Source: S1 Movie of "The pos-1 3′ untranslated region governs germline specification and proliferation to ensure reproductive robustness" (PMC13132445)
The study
POS-1 is an RNA-binding protein made from maternally supplied mRNA. The authors used CRISPR to replace most of the endogenous pos-1 3′UTR with a short 23-nucleotide sequence, and compare these worms with controls that keep the full 3′UTR.

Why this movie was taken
To follow POS-1 protein after fertilization. Embryos were dissected from worms grown at 20ºC, identified at the one-cell stage and filmed with a 63X objective, with identical microscope settings for all images. Top row, "WT UTR (20)": control, GFP-tagged POS-1 with its normal 3′UTR. Bottom row, "mut UTR (20)": the same tagged gene with the 3′UTR deletion. Left, DIC; right, GFP (shown in grey), reporting GFP::POS-1. One frame every 5 min, for 90 min. No clock is printed; whether the two embryos are aligned in time is not stated. In a related still figure the posterior is to the right; this is not stated for the movie. Scale bar 5 µm.

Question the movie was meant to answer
How do the amount and location of GFP::POS-1 compare over time between embryos with and without the normal 3′UTR?

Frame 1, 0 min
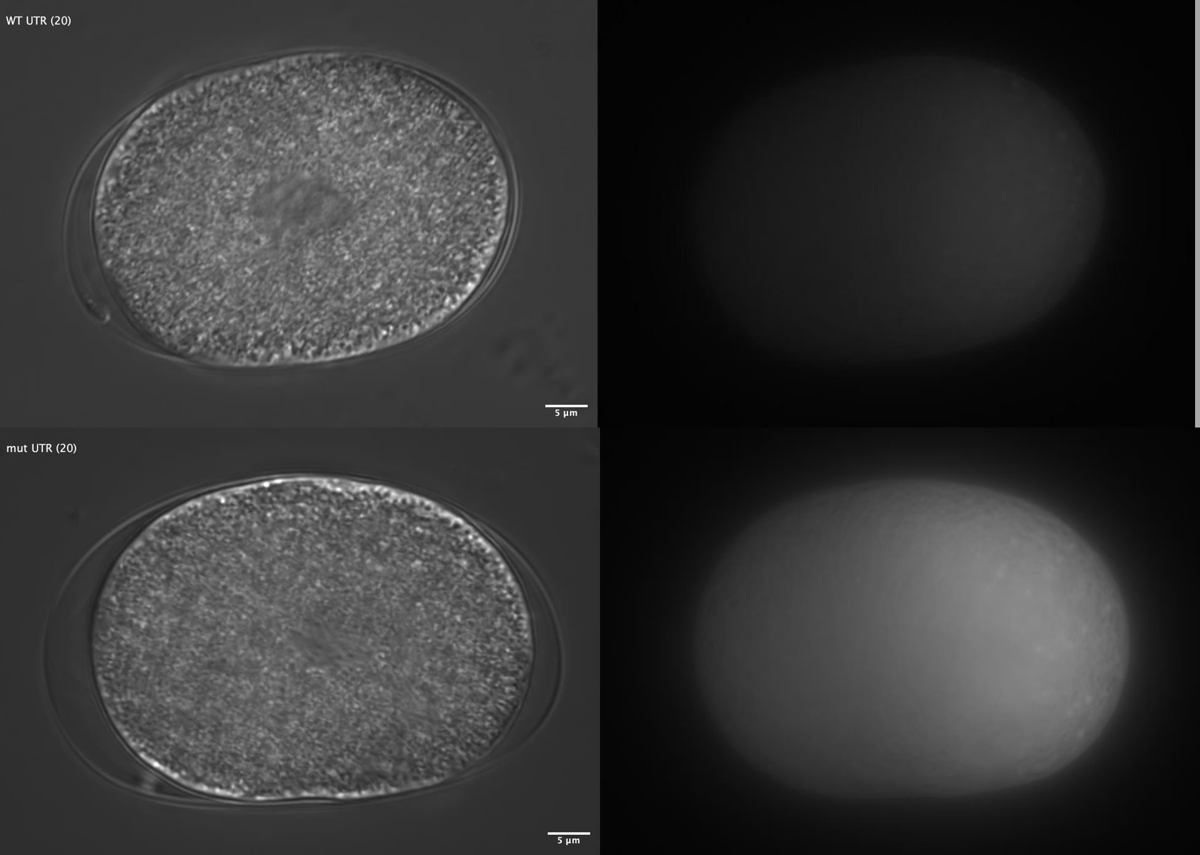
Both embryos are one-cell zygotes, already polarised and apparently in or near the first mitosis: neither has a furrow, and each has a central area cleared of yolk granules, elongated in the control and fainter in the mutant, probably the spindle region. Because transcription is largely silent at this stage, the zygote runs on maternal mRNAs, whose 3′UTRs carry the binding sites that set when and how much they are translated. POS-1 is itself one of these regulators, binding other maternal transcripts to help specify posterior and germline fates. From other work, PAR-1 restricts MEX-5 activity to the anterior, where MEX-5 makes POS-1 more mobile, so POS-1 accumulates posteriorly before division and is inherited mainly by the germline cell P1.

The experiment asks whether the pos-1 3′UTR controls the protein's amount, its placement, or both. Already the mutant zygote's GFP::POS-1 signal is about three times the control's at identical settings, suggesting that the UTR normally limits POS-1 production before or around fertilization, though this is one embryo per genotype. Yet in both, POS-1 is enriched toward the same end, presumably posterior, and to a similar degree, a little over twofold from end to end, so the gradient forms without most of the UTR. Small puncta dot the POS-1-rich end of both zygotes, faintly in the control. They are probably P granules, or the P-body-like condensates that hold POS-1 on the surface of P granules in P1 in other work (PMC9686995).

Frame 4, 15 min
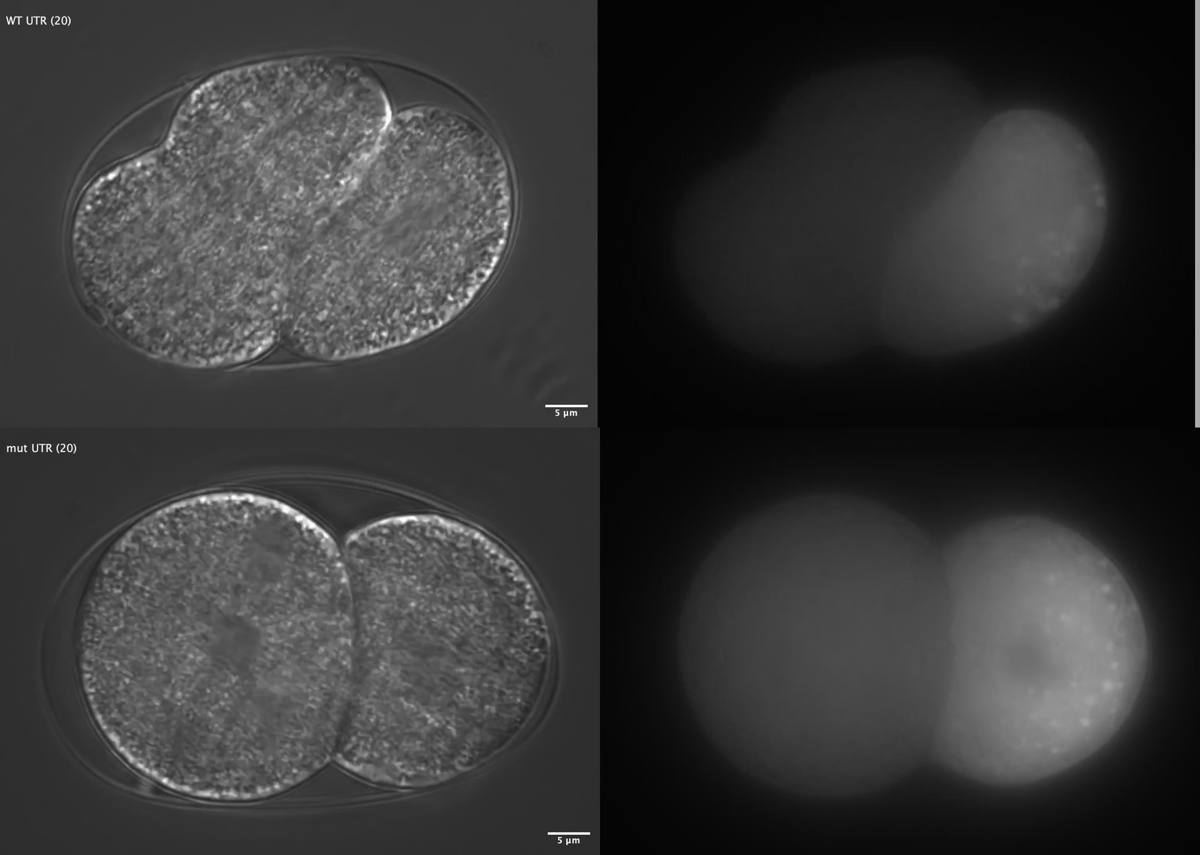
Both zygotes have divided unequally into a larger anterior AB and a smaller posterior P1, and P1 has inherited most of the POS-1, which confirms that the enriched end was posterior. A sharp step in POS-1 now marks the cell boundary in both embryos, so unequal inheritance does not need most of the 3′UTR.

The amounts follow different courses. Control P1 brightens steadily after separating from AB, its AB rises a little too, and the signal of the whole embryo grows by about 60% in 15 min, so moving existing POS-1 between cells cannot explain the rise. It probably reflects new translation of maternal pos-1 mRNA, though GFP maturing on POS-1 already made could add to it. Mutant P1 and AB both hold nearly steady from 5 to 15 min, so the mutant shows no such rise, and no strong somatic loss or bleaching yet. The UTR therefore seems to delay production.

POS-1 is largely excluded from interphase nuclei. Puncta stand out more clearly in control P1 and lie mostly posteriorly, and POS-1 itself now grades toward P1's posterior end, so P1 is repolarising. AB leads P1: control AB is furrowing while P1 has lost its nuclear shadow and is probably in mitosis, and mutant AB has lost its shadow while P1 keeps one.

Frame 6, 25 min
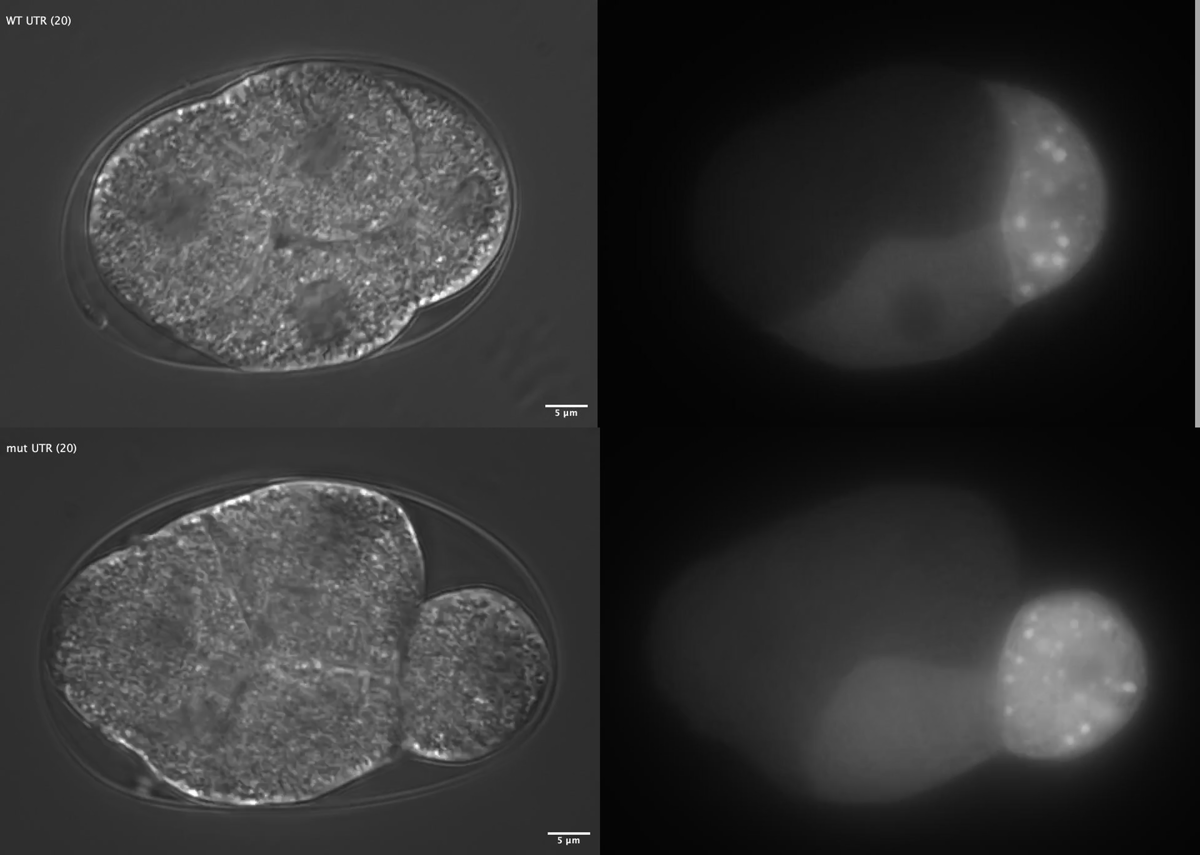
Both P1 cells have now divided asymmetrically, repeating the zygote's sorting one generation on: the posterior germline daughter P2 keeps most of P1's POS-1, EMS gets less and the AB daughters hold least. Mutant P1 shows how, because POS-1 already grades posteriorly within the still-connected cell during division, with its puncta in the future P2. This supports P1 repolarising, and shows that this sorting too works without most of the 3′UTR. Puncta, probably P granules with their attached condensates, are conspicuous only in P2, and are larger than in control P1, perhaps through fusion or POS-1 recruitment.

The genotypes are converging in amount. Mutant P2 remains brighter, but only by about a third, and the EMS cells differ less than the zygotes did. Segregation into a small cell contributes to control P2's brightness, and the whole control embryo has stopped gaining signal since 20 min, so new translation need not explain all of it. The AB daughters now start to dim in both embryos, by roughly a third in ten minutes, while P2 stays bright. This points to somatic turnover; in other work, ZIF-1 targets the related germline protein PIE-1 for destruction in somatic cells (PMC6288838), and POS-1 probably follows the same route. Thinner daughter cells and some bleaching may add to the dimming. The control reached four cells first, so matched times are not quite matched stages.

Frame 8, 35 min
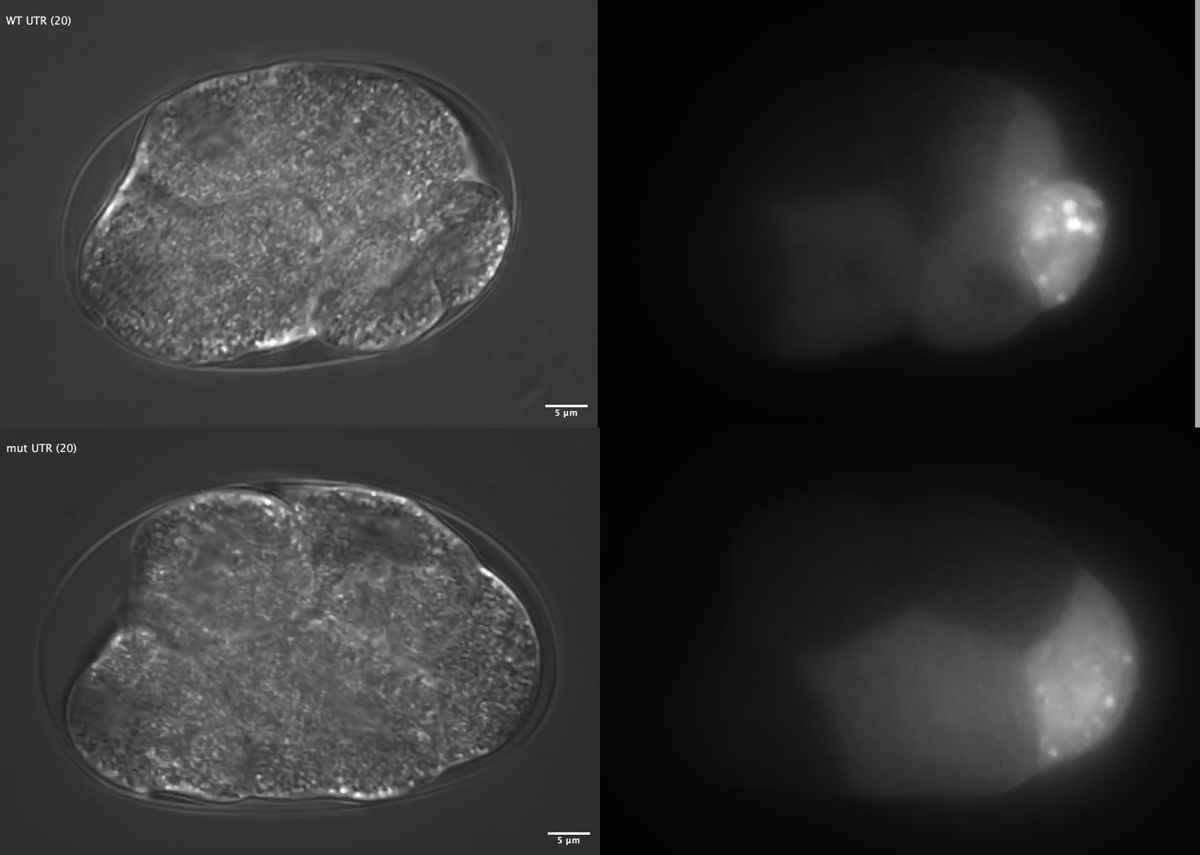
The control germline has sorted POS-1 a third time: P2 has divided into bright, puncta-rich P3 and a dimmer sister, C. Before division, POS-1 and the puncta gathered in the part of P2 beside EMS's posterior daughter, and P3 formed there. This fits the P2 polarity reversal known from other work, in which the germline daughter arises next to the gut precursor E. P3's larger, brighter puncta probably reflect concentration of P granules and their condensates, and perhaps fusion. EMS has also divided, and its daughters, MS and E, are dimming.

The mutant trails: its AB daughters are dividing, its EMS has no clear nuclear shadow and is probably in mitosis, and its P2 remains undivided. But mutant P2 is already polarising for the same sorting. POS-1 was nearly even across it at 30 min and is now about one and a half to two times brighter, with more of the puncta, on the side where the control formed P3. The dimmer opposite side is therefore mainly redistribution, not loss. The polarity begins to shift before EMS has visibly divided. Mutant AB signal keeps falling while EMS largely holds, which bleaching alone would not explain and which favours somatic turnover acting earlier in AB. Control P3 is now about as bright as the POS-1-rich side of mutant P2, but they are a division apart, so this does not establish equal amounts.

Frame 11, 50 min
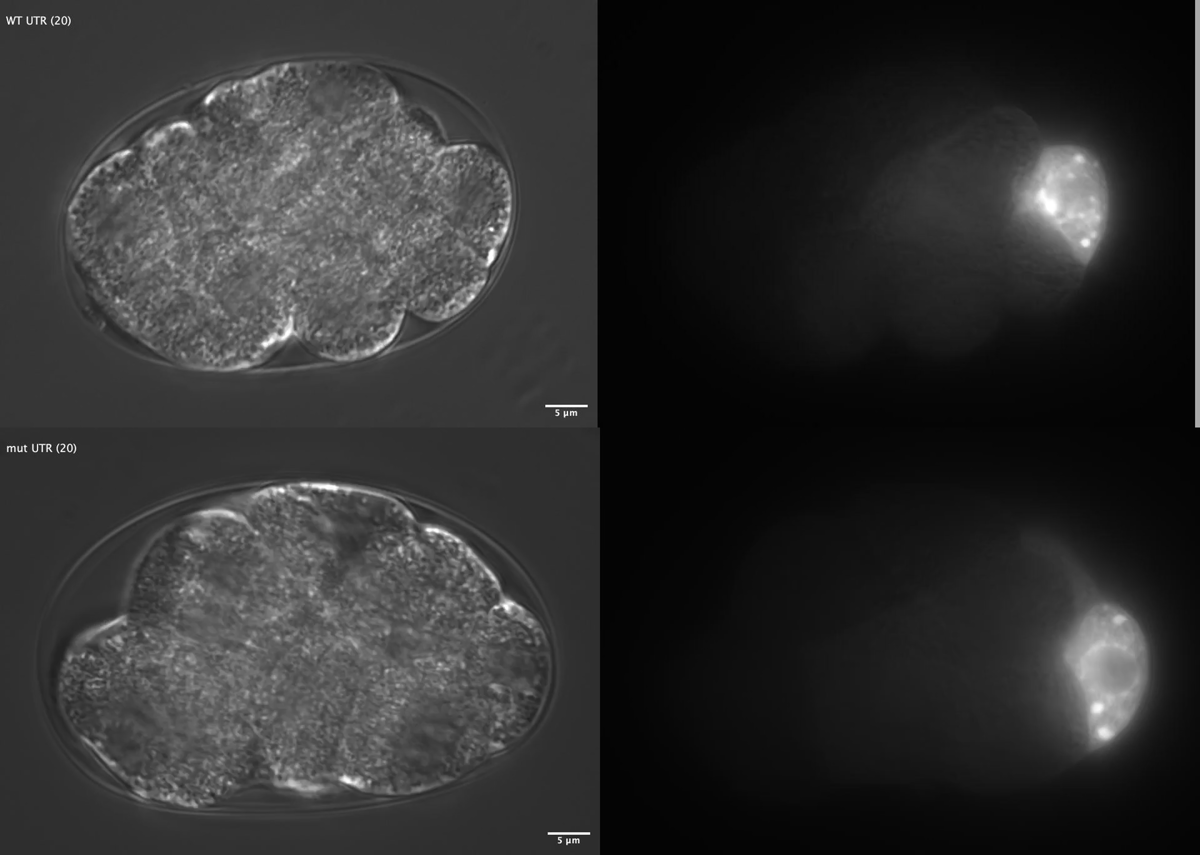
The mutant germline now makes the same third sorting as the control. Its P2 finishes gathering POS-1 and puncta on the side facing E, then by 45 min divides into bright P3 beside E and dimmer C, so the P2 polarity reversal and the partitioning that follows also work without most of the 3′UTR.

Somatic cells are meanwhile losing inherited POS-1 in both embryos. Mutant EMS divides by 40 min, and E starts brighter than MS, though light from the neighbouring germline cell adds to E. MS loses more than half of its signal above the AB cells within the next five minutes; E falls more gradually and is dim by 50 min, as is C soon after its birth. P3 stays bright under the same illumination, so bleaching cannot be the main cause. This fits somatic degradation, probably through ZIF-1, and needs little of the pos-1 3′UTR.

Comparing P3 with P3, the two genotypes now look similar in amount, the mutant's perhaps slightly lower, so the mutant's early excess has not persisted in the germline. Mutant P3 excludes POS-1 from its nucleus, with a bright perinuclear rim and large puncta, perhaps P granules associating with the nuclear envelope.

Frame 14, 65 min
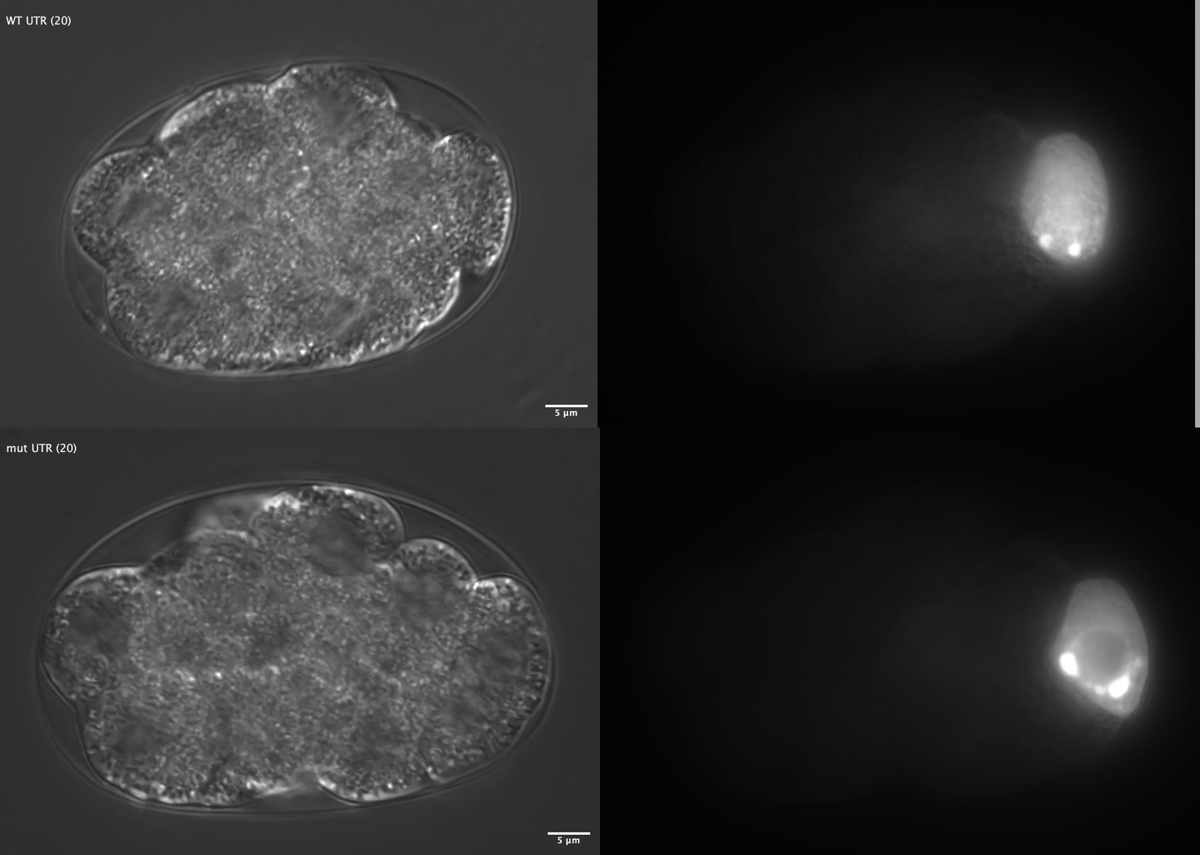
The germline is preparing a fourth sorting: P3 remains undivided in both embryos but has polarised its puncta. Several scattered at 50 min have been reduced to a few large ones on the side toward the E lineage, two dominating in each P3, probably through directed movement and fusion, or dissolution elsewhere. In the control they had already clustered there by 60 min. In other work, P3 divides into the somatic cell D and the germline founder P4, which forms on that side, so this looks like preparation for that division. It again works without most of the UTR.

Mutant P3's nucleus lies between its two big puncta, supporting P granule association with the envelope. Control P3 shows no nuclear shadow and may be entering mitosis, though focus could hide it.

Somatic cells are now dim in both, so POS-1 is essentially confined to P3. A faint patch remains beside P3, stronger in the control, which could be residual POS-1 in an out-of-focus cell such as C or glow from P3. The mutant's early excess has not returned: P3 is about 15% dimmer in the mutant than in the control. The mutant's puncta look larger at this moment, but the control's cluster was as intense at 60 min, so a lasting size difference is not shown.

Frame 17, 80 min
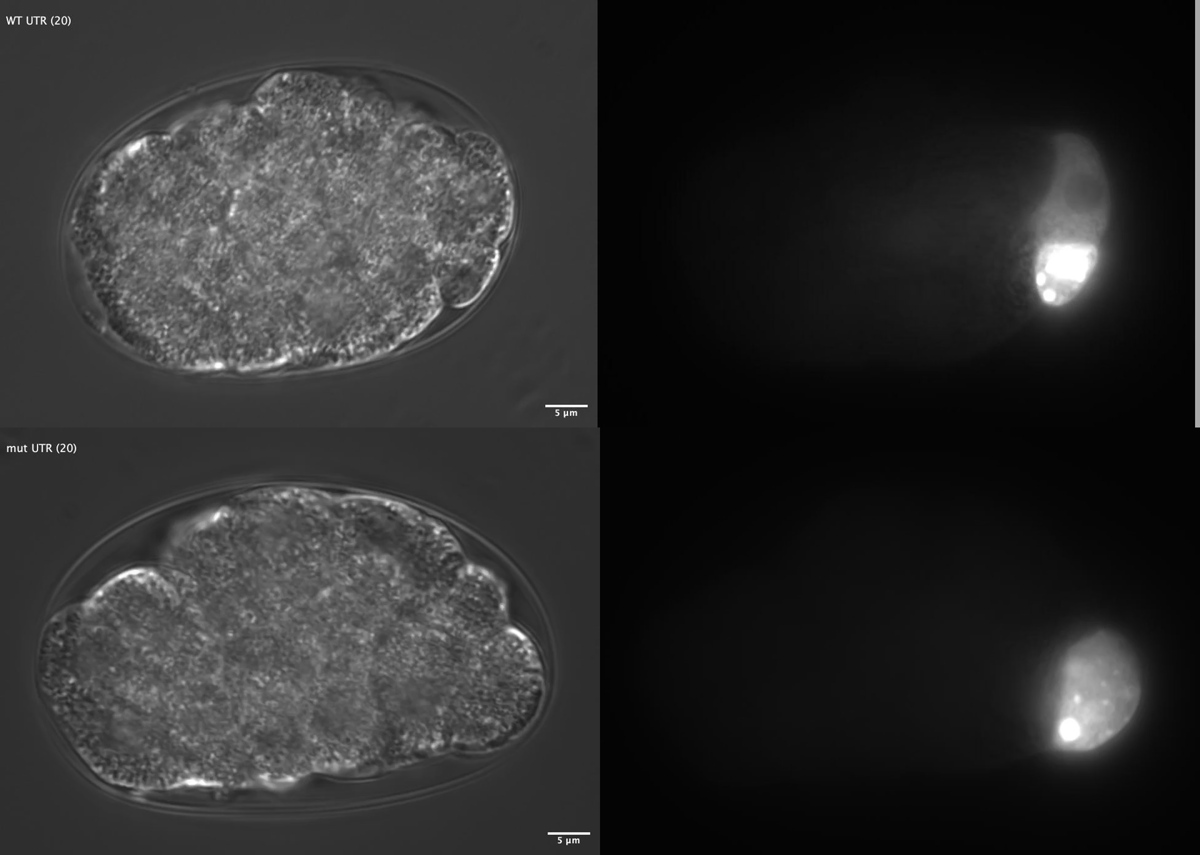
The control germline has completed its fourth asymmetric division. By 70 min P3 has split into a small P4, which keeps the large puncta and most of the POS-1, and a larger, dimmer D. This supports the earlier reading that control P3 was entering mitosis. P4's position beside the E lineage also fits the earlier polarisation. P4 brightens further by 75 min, probably because P granules gather around its nucleus or come into focus, though new translation is possible. D re-forms a nucleus that excludes POS-1 and dims over ten minutes, consistent with somatic degradation.

Mutant P3 has not visibly divided. Its nuclear shadow is gone by 70 min, and its two dominant puncta give way to one large one near the E side plus small scattered ones. It may be entering mitosis as P granules leave the envelope, though focus could also explain this. The mutant has trailed throughout, so this is no evidence of failed division, and comparing its P3 with control P4 cannot show a genotype difference in POS-1 amount.

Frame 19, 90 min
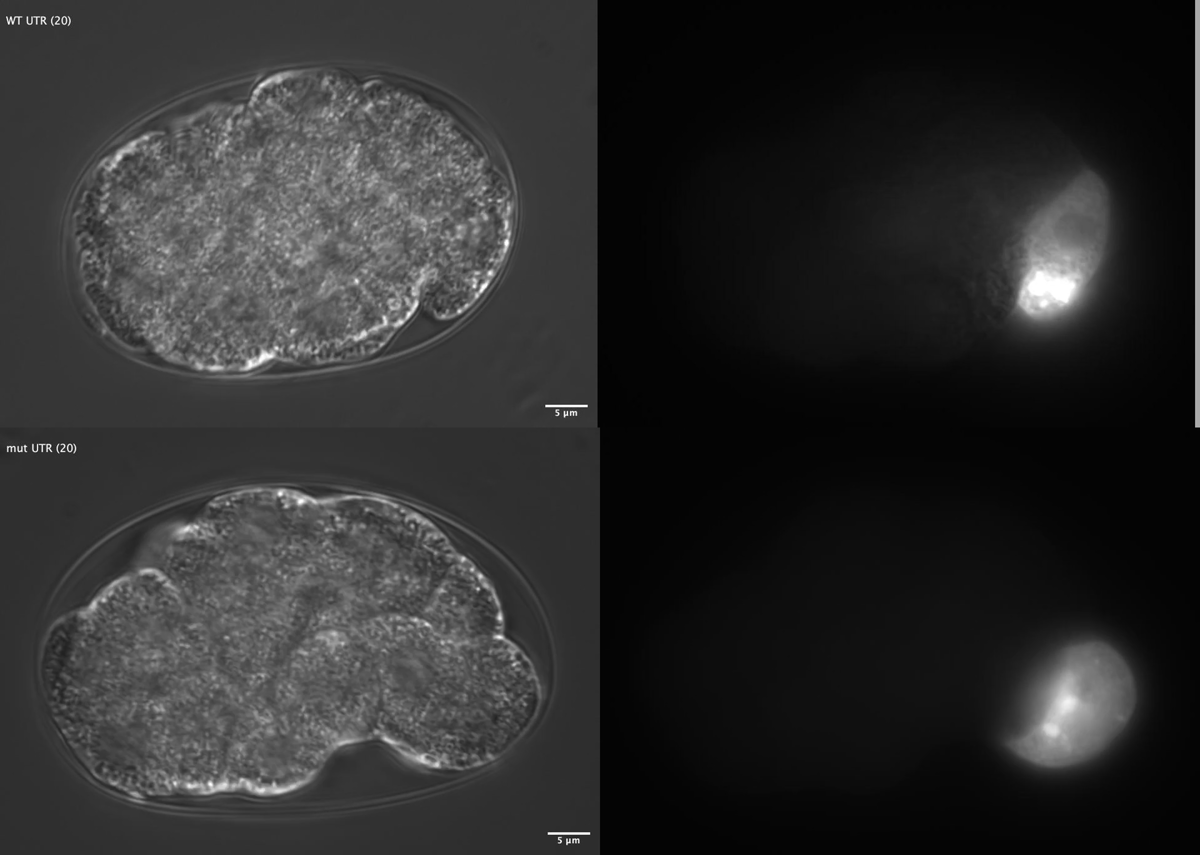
The control P4 stays the main holder of POS-1, its puncta crowded into irregular clusters, probably P granules around its nucleus mixed with the POS-1 condensates that other work finds merging with them in P4 (PMC9686995). D keeps a nuclear shadow and has stopped dimming: after losing about a third of its POS-1 signal in its first ten minutes, it holds level from 80 to 90 min. Control MS, by comparison, lost about two thirds in its first 15 min. D may degrade POS-1 weakly at this stage, although light from P4 could inflate its signal.

Mutant POS-1 is still confined to the posterior P3 region, but no boundary between P4 and D is resolved. The large punctum becomes indistinct by 85 min, and a broad patch with two small foci appears on the E-facing side by 90 min. P granules may be redistributing, or P4 may lie out of focus beneath D; the mutant embryo has also changed shape.

Across the movie, losing most of the UTR gave early excess POS-1 without preventing its germline sorting through P3, in this single pair of embryos.

